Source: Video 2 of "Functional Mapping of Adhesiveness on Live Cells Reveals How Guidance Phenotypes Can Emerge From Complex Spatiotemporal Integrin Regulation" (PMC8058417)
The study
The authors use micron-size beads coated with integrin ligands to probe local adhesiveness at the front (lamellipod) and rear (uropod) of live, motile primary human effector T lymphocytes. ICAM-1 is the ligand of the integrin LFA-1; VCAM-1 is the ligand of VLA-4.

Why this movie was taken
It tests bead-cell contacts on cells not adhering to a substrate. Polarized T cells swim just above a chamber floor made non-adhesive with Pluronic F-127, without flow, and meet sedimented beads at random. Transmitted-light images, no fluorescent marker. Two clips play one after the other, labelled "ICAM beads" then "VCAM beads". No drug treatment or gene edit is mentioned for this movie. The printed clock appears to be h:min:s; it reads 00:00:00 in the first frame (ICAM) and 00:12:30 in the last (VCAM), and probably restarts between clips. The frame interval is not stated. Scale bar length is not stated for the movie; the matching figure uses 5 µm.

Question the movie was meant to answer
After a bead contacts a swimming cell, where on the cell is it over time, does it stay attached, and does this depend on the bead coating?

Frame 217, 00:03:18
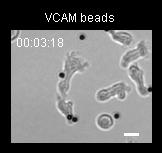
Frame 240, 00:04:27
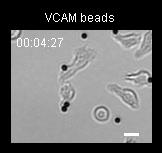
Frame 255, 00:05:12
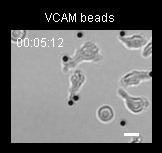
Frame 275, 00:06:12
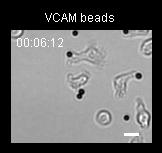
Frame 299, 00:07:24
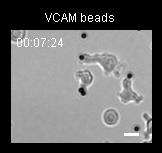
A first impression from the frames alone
A retained VCAM-1 bead forks the uropod, and its prong then becomes the tail tip. The bead slows before the tail end and the rear looks forked: one prong runs to the bead and a bare prong continues beside it. By about 7:12-7:24 there is a single stalk with the bead at its end, and this persists in later frames. A strongly held adhesion site may therefore compete with the existing uropod and replace its tip, instead of being passively delivered to it. The fork and its loss are seen. Merger or retraction of the bare prong is inferred, and rotation could superimpose the prongs.

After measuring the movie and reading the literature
Bead rests beside a come-and-go tail knob
In one swimming T cell, a VCAM-1 bead carried to the back sits for a while beside a small knob at the tail end, which looks like a fork, but the tail already had such a come-and-go knob before the bead touched the cell and hardly narrows afterwards, so there is no good sign that the bead made a new tail tip.

The decisive test, 3D imaging with a uropod marker, cannot be run on this single-plane movie. One test I could run came out against part of my first reading: the knob seen late does not match the early knob above background. I therefore no longer claim that it is the same knob.

A polarized T cell swimming without adhesion picks up one VCAM-1 bead at its front near frame 190 and carries it back. The first reader saw the rear fork and then saw only a bead-tipped stalk, and proposed that the bead's adhesion site replaced the tail tip.

Seen, in 1 of 1 focal cell. The bead slows on the tail. A small rounded knob lies beside or behind it through about frames 240-293, and the distance between them falls from about 10.5 to 7 px. The knob fades at 293-295, and the bead looks terminal until about 350.

Three results argue against a new tip. First, this tail shows a knob at frames 151-157, a blunt end at 160-180 and a knob again at 184-198, all before the bead reaches it; the knob comes and goes without the bead. Second, the stalk is 12.25 px wide before the fork, 13.0 px during it and 11.25-11.4 px after it. That is about 13% narrower, not half, while the bead goes from the stalk's edge to its middle. Third, a bead beside a bare tail end is seen in 4 of 5 bead-carrying cells followed, two of them with ICAM-1 beads. A change from side to end is seen in 3 of 5, including one ICAM-1 cell whose bead then left. Firm VCAM-1 holding is not needed for this view.

My reading is one wide uropod, with the bead edging along its flank to the end and overlapping or hiding a transient knob (about 62%). Real shrinkage of the knob is a serious rival (about 28%), helped by the slight narrowing and the failed template match. Replacement of the tip by the bead site is unlikely (about 6%). Rotation and mechanism are untested.

The nearest paper that I opened is the source itself. It reports transport to, and retention at, the uropod, and Figure 4A shows this cell with the bead beside the bare tail foot, without comment. The supplement and Figure 1 add nothing on forks. I found no paper on bead-driven tip replacement among openly licensed titles and abstracts. What is left as new is a description in one cell, of low interest.

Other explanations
(a) The terminal knob really shrinks or is absorbed as the bead arrives, without competition: about 28%. For: fading at 293-295, shrinking distance, slight narrowing and no template match to the late knob, knob loss on the same tail without a bead. Against: only that overlap explains the view as well.
(b) The bead's adhesion site makes a prong that replaces the uropod tip (first reader): about 6%. For: bead-ended stalk at 296-345; 13% narrowing. Against: knob precedes the bead and comes and goes alone; stalk not halved; side-to-end change in an ICAM-1 cell.
(c) Neighbouring cell pulls or touches the stalk: about 4%. For: contact at about 238-250 and 300-310. Against: the change at 293-295 comes between these contacts.
Compression limits resolution of two membranes; it does not explain a knob visible by eye through about 50 frames.

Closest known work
PMC8058417 (source, opened, targeted passages and Figs 1 and 4): nearest. Same cell, rearward transport and retention at the uropod; the fork view is in Fig 4A without comment. Left as new: only the description of a come-and-go tail knob beside the bead, in one cell.
PMC7265309 (opened, targeted passages): dendritic cells put protrusions into several channels and retract all but one; shares only the idea of competing protrusions, at the front and without beads.
Not opened, abstract openings only: PMC5299216 (bead carried rearward on fibroblast lamellipodium), PMC3619129 (ERM proteins and flotillins in the T cell uropod), PMC10431918 (uropod detachment of neutrophils). Aoun et al. 2020 (swimming, cited by the source) was not found in the available set. No paper on bead-driven uropod tip replacement was found in the openly licensed titles and abstracts searched.

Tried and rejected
Whole-cell mask with PCA axis for tail overhang: merges with the neighbour. First automated stalk width: latched onto borders, replaced by a check. Forward knob tracking after frame 294: drifts onto the bead halo. The claim in my earlier draft that the same knob reappears: withdrawn after the template test. The earlier statement that the knob is present continuously before contact was not made and would be wrong. Conversion to um: bar and bead size disagree.

